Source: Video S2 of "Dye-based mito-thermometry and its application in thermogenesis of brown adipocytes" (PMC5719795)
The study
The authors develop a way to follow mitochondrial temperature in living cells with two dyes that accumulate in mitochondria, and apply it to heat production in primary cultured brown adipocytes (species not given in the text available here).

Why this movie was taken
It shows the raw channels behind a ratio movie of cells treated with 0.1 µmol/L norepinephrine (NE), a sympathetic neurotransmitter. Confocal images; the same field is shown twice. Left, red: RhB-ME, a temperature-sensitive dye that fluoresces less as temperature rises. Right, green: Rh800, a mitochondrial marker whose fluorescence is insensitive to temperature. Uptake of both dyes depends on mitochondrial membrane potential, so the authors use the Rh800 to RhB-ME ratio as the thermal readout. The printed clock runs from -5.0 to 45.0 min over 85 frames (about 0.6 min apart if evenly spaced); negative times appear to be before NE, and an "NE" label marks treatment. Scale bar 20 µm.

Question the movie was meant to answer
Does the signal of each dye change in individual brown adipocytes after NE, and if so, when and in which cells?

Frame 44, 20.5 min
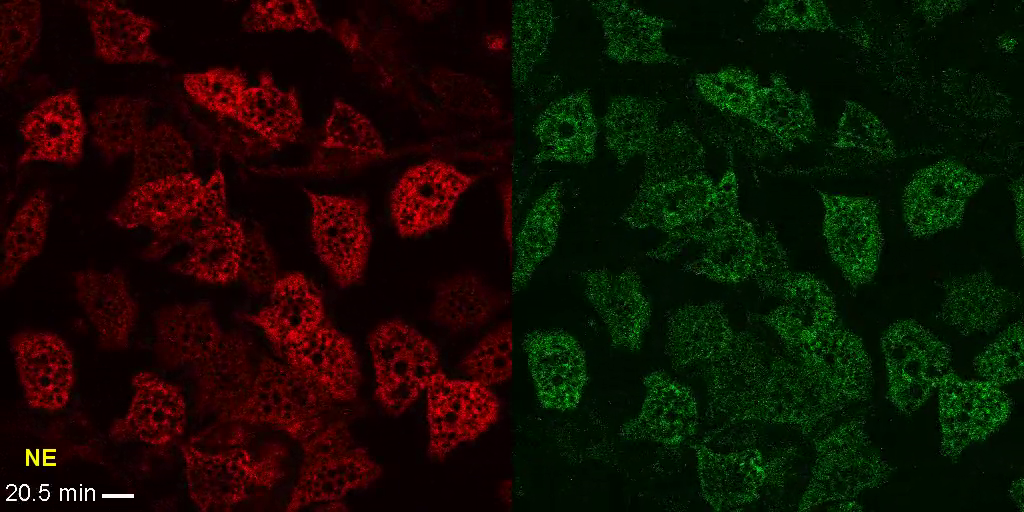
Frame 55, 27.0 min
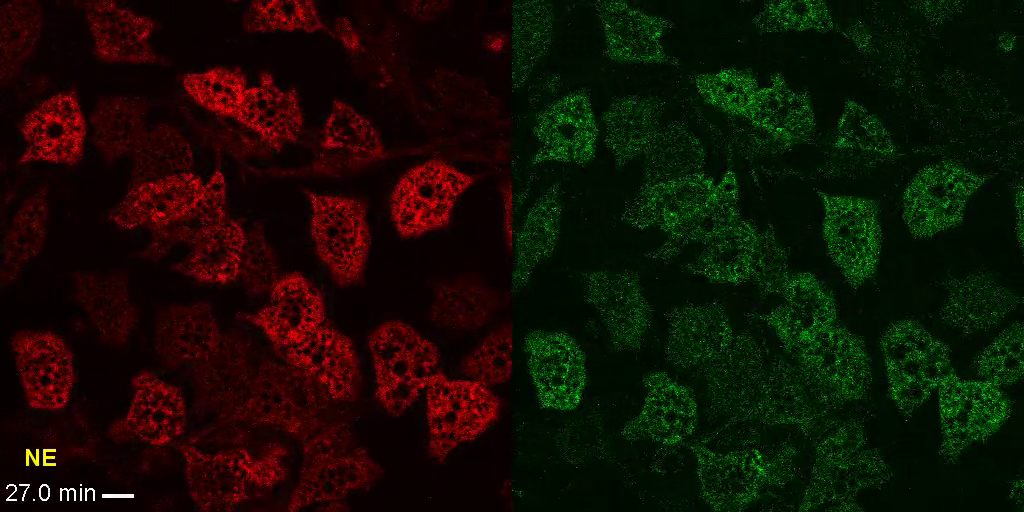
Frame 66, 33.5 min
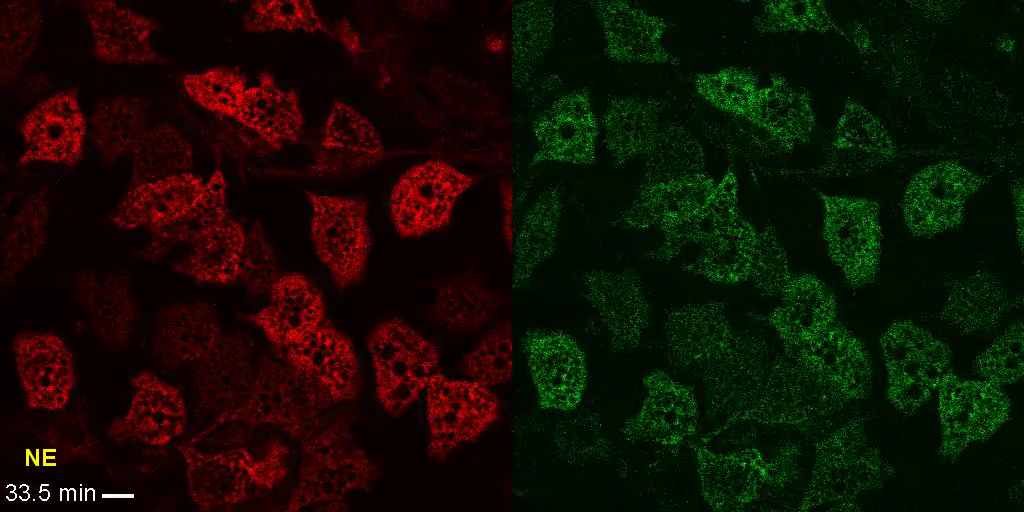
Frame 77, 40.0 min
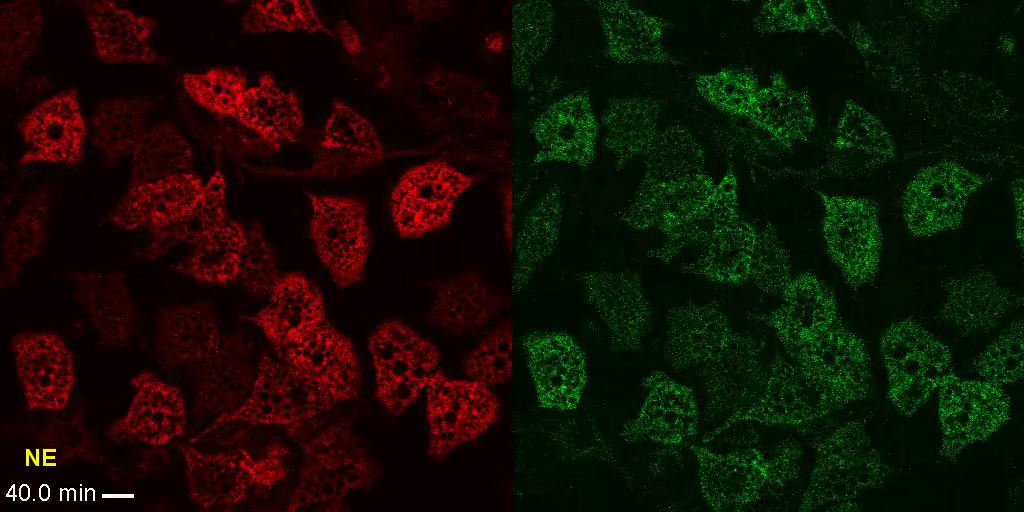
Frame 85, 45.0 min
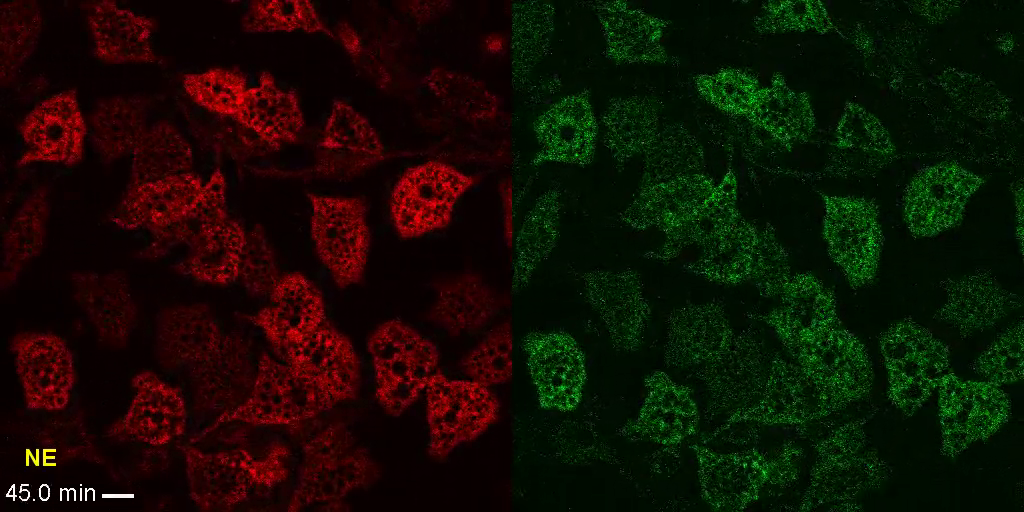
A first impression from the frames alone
A depolarised-looking adipocyte regains both dyes with no reported washout. Seen: the cell is dim in RhB-ME by about 18.5 min, stays dim past 33.5 min, brightens gradually from about 36 min and is still bright at 45 min. Rh800 also rises, while the two early responders beside it stay dim. Inference: return of the temperature-insensitive dye points to renewed potential and dye uptake, not cooling alone. Spontaneous termination in one cell suggests local desensitisation, phosphodiesterase activity, falling free fatty acid or renewed UCP1 inhibition. Movement in z could add to it.

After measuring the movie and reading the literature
Some stimulated brown fat cells recharge mitochondria unaided
In one recording, 2 of 13 mouse brown fat cells that lost mitochondrial dye after norepinephrine took back about half of it 20 minutes later with the drug not washed out, as expected if their mitochondria regained charge, while the other 11 stayed largely dim.

In 2 of 13 brown adipocytes that lost dye after norepinephrine, both mitochondrial dyes came back by half or more with the drug not washed out. The test that would settle the cause, a separate plasma-membrane probe or a fresh dose at recovery, cannot be run on this movie, and there is no second NE field.

The cell the reader chose holds up. It loads both dyes until about 13.5 min, loses 45% of its RhB-ME and 36% of its Rh800 by about 30 min, then from about 35 min regains half of each loss. The dye ratio goes 0.54, 0.63, 0.54, and the authors' ratio movie of the same recording agrees. Its droplet map stays in place (r about 0.9, shift at most 1 pixel). Two early-responding neighbours stay dim.

A second, thin cell at upper right recovers too, at both poles around a dim centre. It is weaker evidence: its texture match drops to 0.71 in the trough, and its Rh800 returns largely in one step at frame 81 that compression may have shaped, although its RhB-ME rises gradually. Four more of the 13 recover slightly and seven hardly at all. Texture contrast also rises a little in some cells that did not refill, so I do not lean on it.

With CCCP, 0 of 20 regions reverse. The ratio does not drift back by itself.

NE was injected once into a static bath. Return of temperature-insensitive Rh800 rules out cooling alone in the main cell. Renewed mitochondrial potential is the best reading, but it is inferred from dye content; plasma-membrane repolarisation remains possible. The proposed off-switches (desensitisation, phosphodiesterase, fatty acid, UCP1 inhibition) are untested. Both cells start to recover at about 35-37 min, so fading NE in the bath is also possible.

The paper reports responder fractions and a mean that plateaus (Fig. 3J); it does not mention recovery. The nearest known result is repolarisation after NE washout (PMC3983686). What is left as new is partial recovery without washout, in two cells. A later paper from the same laboratory plots 150 single-cell traces that I could not view and that may show it (PMC5680398). I call this a new case of a known kind.

Inference for the method: in these two cells the thermal ratio rose and fell with dye loss and reloading, so it may not be independent of potential.

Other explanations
1. Height or focus change: about 5% for T, about 15% for C. T: fixed texture, r about 0.9, no shift above 1 px. C: texture falls to r 0.71; but C regains dye at both poles around a centre that hardly changes (16.9 to 18.7). No z-stack; widest pinhole.
2. Light from the adjacent bright cell: under 2%. Its RhB-ME fell 2.4% while T's rose 42%.
3. Cooling alone: under 3% for T. It would not raise Rh800 by 25%. Added cooling cannot be separated from dye effects.
4. Plasma-membrane repolarisation as main cause: about 10%. It also reloads cationic dyes. Not testable here.
5. Laser- or stress-triggered permeability transition that closes: about 5%. The vehicle mean is flat (Fig. 3J), but a mean could hide rare cells.
6. Compression: under 2% for T (gradual in both dyes before frame 81); a real contributor to the timing of C's Rh800.
The reader's 'one cell' is too narrow: two clear, four slight.

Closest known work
Nearest: PMC3983686 (Wikstrom 2014; passages opened). NE depolarises brown adipocytes in minutes; after 1 h of NE and then washout a cell repolarises from one side to the other; potential is also recovered 24 h after NE plus palmitate. Same: reversible depolarisation in one adipocyte. Left as new: partial recovery in 2 of 13 cells by 35-45 min without washout; T shows no clear wave.
PMC5680398 (same laboratory; passages opened): NE splits cells into depolarising and hyperpolarising groups; 150 single-cell traces are plotted and might show reversals, perhaps even these cells. Passages read do not describe recovery; I could not view the plot.
PMC9449420 (same laboratory; passages opened): two groups with CL316,243; no recovery described in passages read.
PMC5635136 (passages opened): NE warms brown adipocytes; no reversal found in passages read.
PMC8278022 (abstract opening only): transient depolarisation of individual mitochondria, not of whole adipocytes under agonist.

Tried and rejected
Focus, bleed-through, cooling alone, intensity drift and codec steps measured. Wave across T: timing differs by no more than about 3 min along either axis with no clear gradient, so not shown. CCCP reversal: 0 of 20 regions. Searches for recovery under continued agonist and washout: no match beyond PMC3983686. Searches on the dye method: none. Corrected from my first draft: texture contrast is not unique to recovering cells, and C is weaker evidence than T.

